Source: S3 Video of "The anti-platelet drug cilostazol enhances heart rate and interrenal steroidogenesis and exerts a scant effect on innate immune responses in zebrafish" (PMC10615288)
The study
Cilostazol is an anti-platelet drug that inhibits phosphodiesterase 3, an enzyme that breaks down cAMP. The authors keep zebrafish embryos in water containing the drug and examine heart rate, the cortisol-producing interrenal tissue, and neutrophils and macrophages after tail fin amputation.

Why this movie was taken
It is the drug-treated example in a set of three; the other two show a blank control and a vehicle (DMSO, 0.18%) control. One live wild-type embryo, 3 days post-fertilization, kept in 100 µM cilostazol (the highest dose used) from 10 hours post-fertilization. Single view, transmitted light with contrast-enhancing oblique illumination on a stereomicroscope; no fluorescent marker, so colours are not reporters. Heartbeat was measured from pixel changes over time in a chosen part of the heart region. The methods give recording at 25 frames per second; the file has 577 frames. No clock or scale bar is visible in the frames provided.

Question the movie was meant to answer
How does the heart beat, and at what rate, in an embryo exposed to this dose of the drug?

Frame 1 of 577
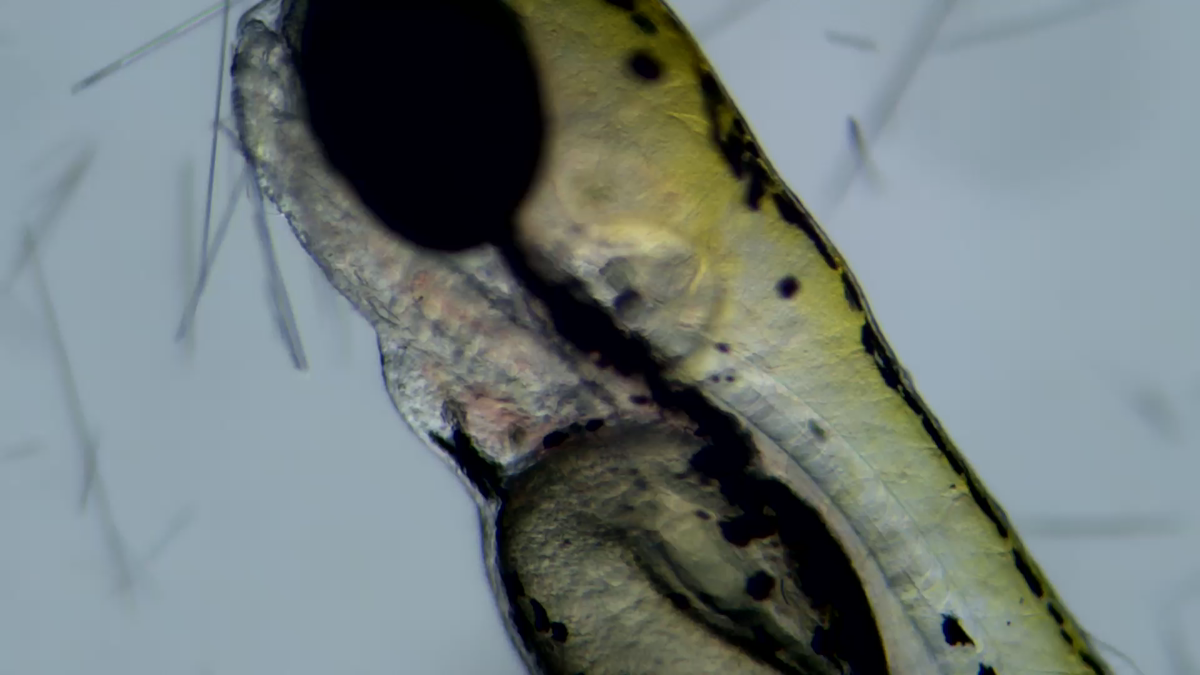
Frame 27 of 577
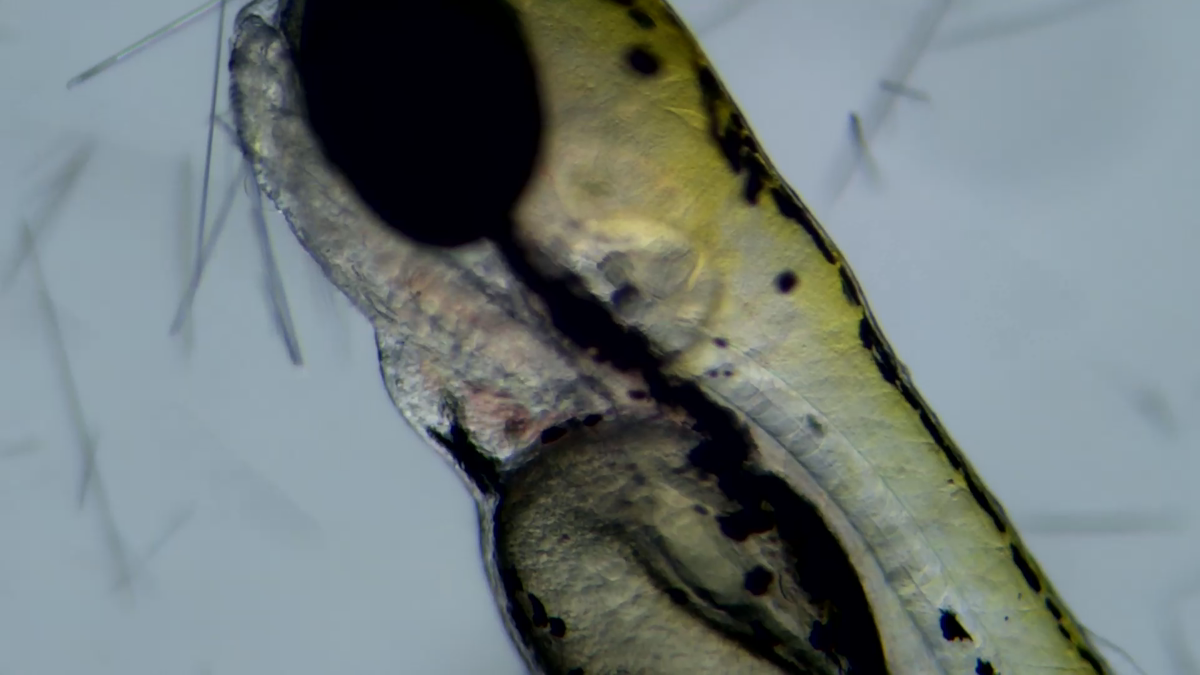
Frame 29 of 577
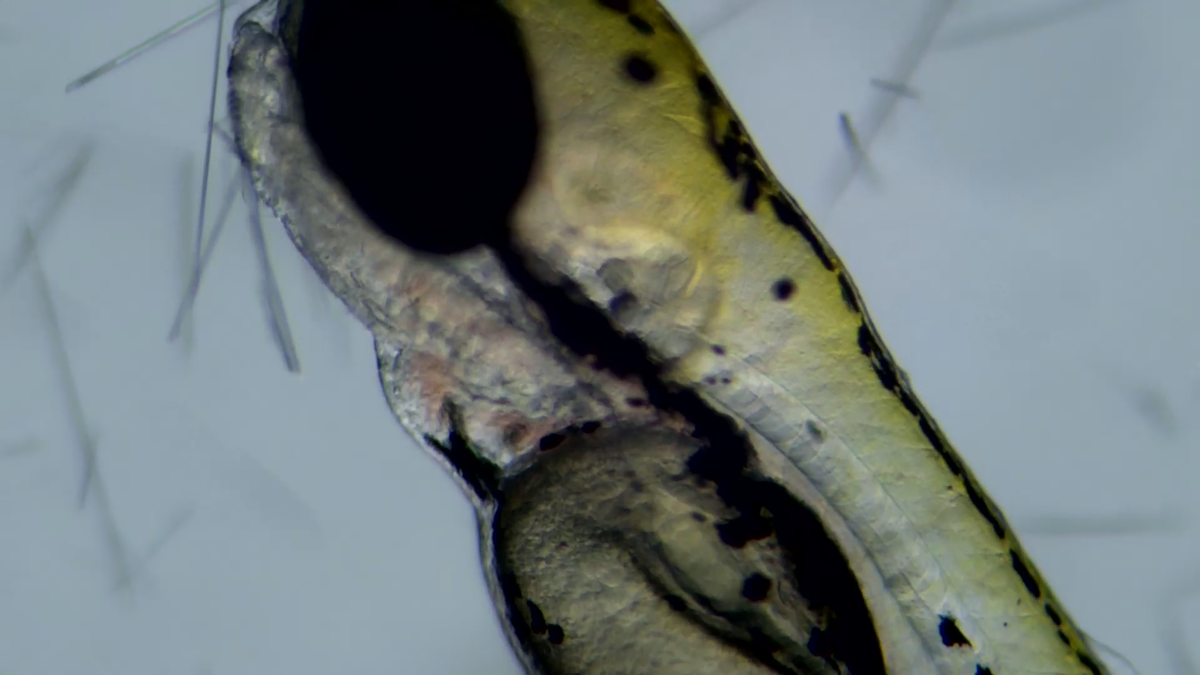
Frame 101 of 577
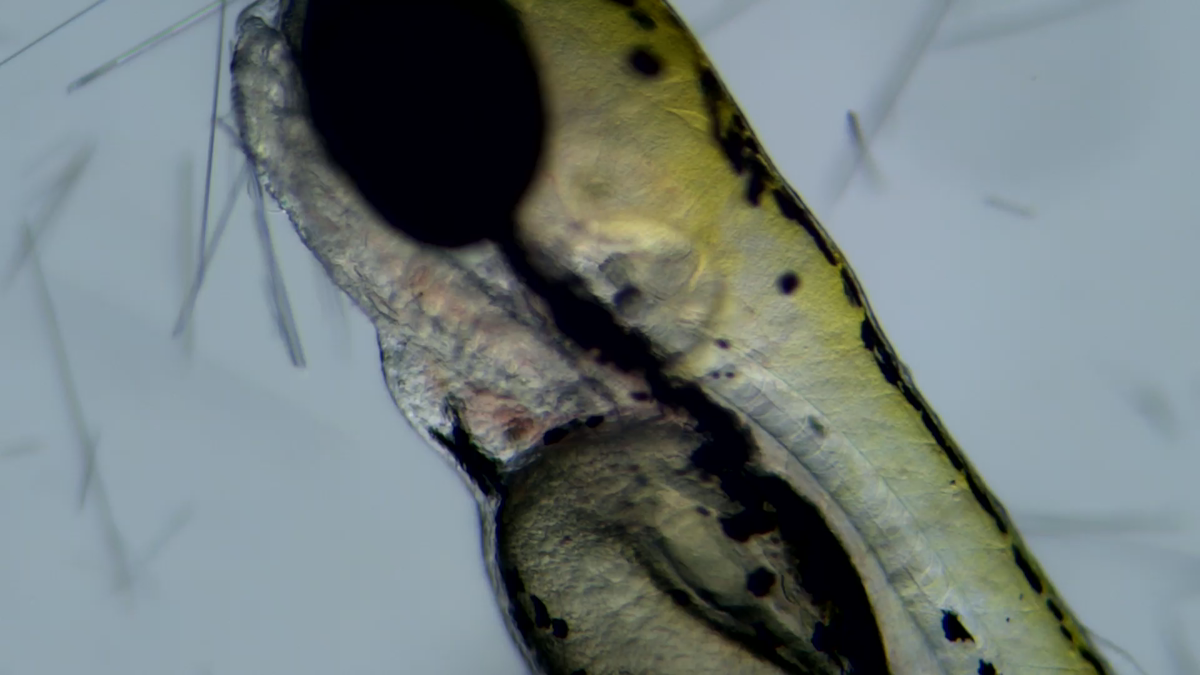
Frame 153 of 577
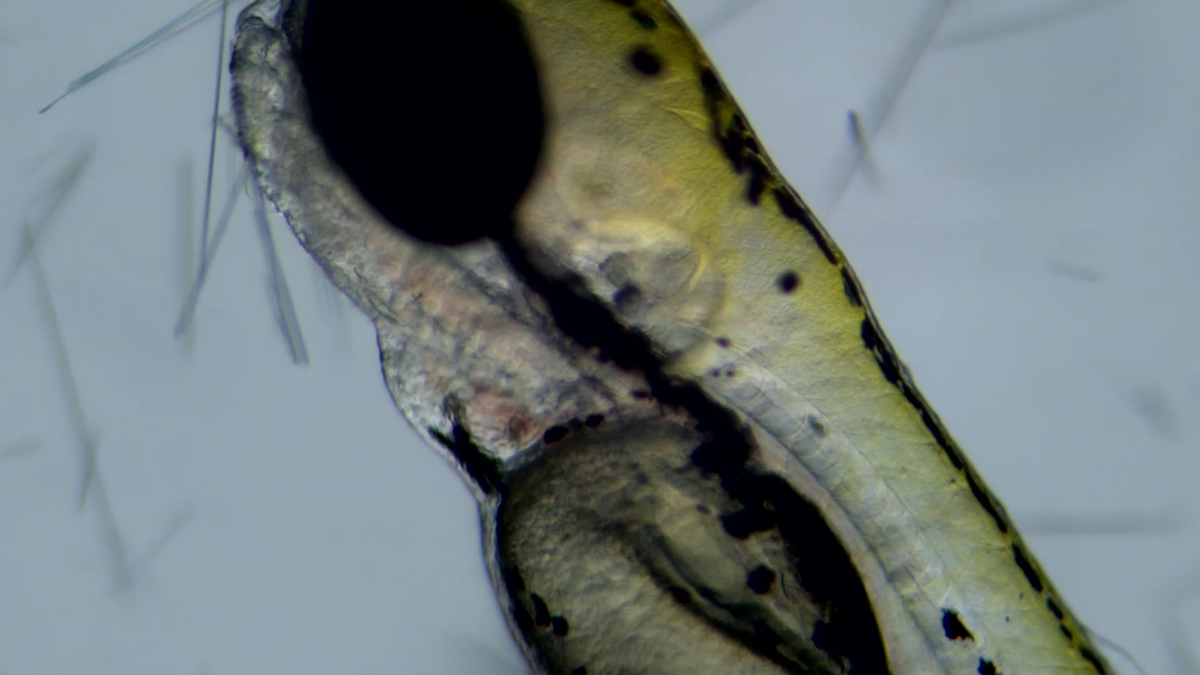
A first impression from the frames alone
Needles suggest the drug has precipitated, so the effective dose is unknown. Seen: straight thin needles surround the embryo, with several fanned around the snout; earlier notes report none in either control movie. Inference: they are probably cilostazol crystals, since it is poorly water-soluble and this is the highest dose. The dissolved concentration would then be capped below 100 µM, and crystals could also act as a local drug store or as a mechanical irritant. Stray fibres are an alternative.

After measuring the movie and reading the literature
Drug crystals probably surround the highest-dose zebrafish embryo
Straight needles lie in the water around the one filmed fish given the highest dose of cilostazol but not around either of two control fish, and because that dose is about five to nine times the measured solubility, the drug has probably crystallised, although nobody has identified the needles chemically.

The tests that would settle this have not been run: nobody has identified the needles chemically, filtered the water or measured dissolved drug. What can be seen is that the one filmed embryo in 100 µM cilostazol is surrounded by needles, and neither of two control embryos is. The needles are there from first frame to last, sharp at the snout and blurred elsewhere, so they lie at several depths. A line detector finds nine to ten long objects, against two to seven in the controls, but fish edges contaminate it; the absence in controls rests mainly on looking. Four of five traced segments were straight to within a pixel; the fifth, at the snout, was not. One needle drifts as a rigid rod. When the fish twitches, the snout fan moves while dish needles stay put, though not in step with the head. That shows contact or shared flow, not attachment.

The best explanation is crystallised drug. A dose of 100 µM is 36.9 µg/mL, whereas two laboratories measured 4 to 8 µg/mL in water, about 11 to 22 µM, and DMSO up to 1.5% does not help. Recrystallised cilostazol can form rods, although the published precipitates are far smaller. The vehicle control argues against solvent or medium as the source.

The paper's text, review and searched rebuttal do not raise solubility. Figure 4A gives modest support: straight lines are clear in one of four live 100 µM panels and possible in two more, with none clear in the other twenty. Against the reading, the fourth 100 µM panel has none, and the 30 and 50 µM rows lack them although those doses also exceed the solubility limit. Fixed 100 µM samples show none either, though washing may explain that.

The consequence is limited. The stated 100 µM probably overstates the dissolved dose in this dish; other doses and dishes were not tested. Nor is there a simple ceiling: heart rate at 2 days and interrenal cell number still rise from 50 to 100 µM. Temporary supersaturation or slow re-dissolving could explain this but is untested. The finding that cilostazol speeds the heart stands, since 10 µM, near or below the limit, also works at 3 days.

Precipitation from DMSO stocks is a known hazard in zebrafish work, and cilostazol's precipitation from DMSO is published. What is new is only its probable, unreported presence here, a caution about the dose axis.

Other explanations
1. Stray fibres (plastic, paper, cellulose), about 8%. For: common in dishes; only one treated dish was filmed; the snout fan looks slightly bent in frames 481-485 and one trace had 4.1 px sagitta. Against: many similar rods, 0 of 2 controls, lines in Fig 4A at 100 µM, 4 of 5 traces straight.
2. Crystals of something else (medium salt, drug impurity or breakdown product), about 6%. For: shape does not identify a chemical. Against: a medium salt should appear in controls; the solubility excess predicts cilostazol. The heart-rate method mentions no anaesthetic, but Fig 4A fish were anaesthetised.
3. Imaging artefact (optics dirt, dish scratches), about 1%. Against: different focal depths, one drifting rod, a fan that moves at the twitch. A scratch could explain an individual static line.
4. Crystals are cilostazol but dissolved drug was still near 100 µM: possible if solution had been renewed shortly before filming; the paper does not say for this assay. For: dose differences between 50 and 100 µM.

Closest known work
Nearest: PMC8619020 (opened). Same: cilostazol in DMSO mixed with water precipitates as crystals, 98-99% out of solution at a much higher load; solubility about 4-6 µg/mL; elongated rods on recrystallisation. Differs: polymer and stirring, micron-sized particles, no animals.
PMC8148127 (opened): cilostazol 8.03 µg/mL in deionised water; formulation work only.
PMC3474771 (opened): dilution of DMSO stocks in zebrafish medium often does not prevent precipitation; not cilostazol.
PMC10572563 (abstract only): the same problem in sea urchin embryo assays.
PMC7463902 (opened) gives 32.4 mg/mL, which would contradict the case; it conflicts with the two measurements above and with its own 'poor' label, so it is treated as a likely unit error.
Left as new: only the sighting of probable cilostazol crystals in this zebrafish exposure. Searches found no other cilostazol zebrafish study.

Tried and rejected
Needle count as an exact number: fish edges and merged crossings contaminate it, and summary ridge statistics separate the movies poorly. First straightness traces: hand-placed endpoints gave false bends; redone with a synthetic bent control. The 50-100 µM plateau in Figs 1 and 3 as proof of a solubility cap: contradicted at 2 dpf and in Fig 2. Firm attachment of the fan to skin: not shown. Crystal irritation as cause of the twitch: one episode in one embryo, not testable. Refractile objects in Fig 6A as crystals: shape differs, not used.

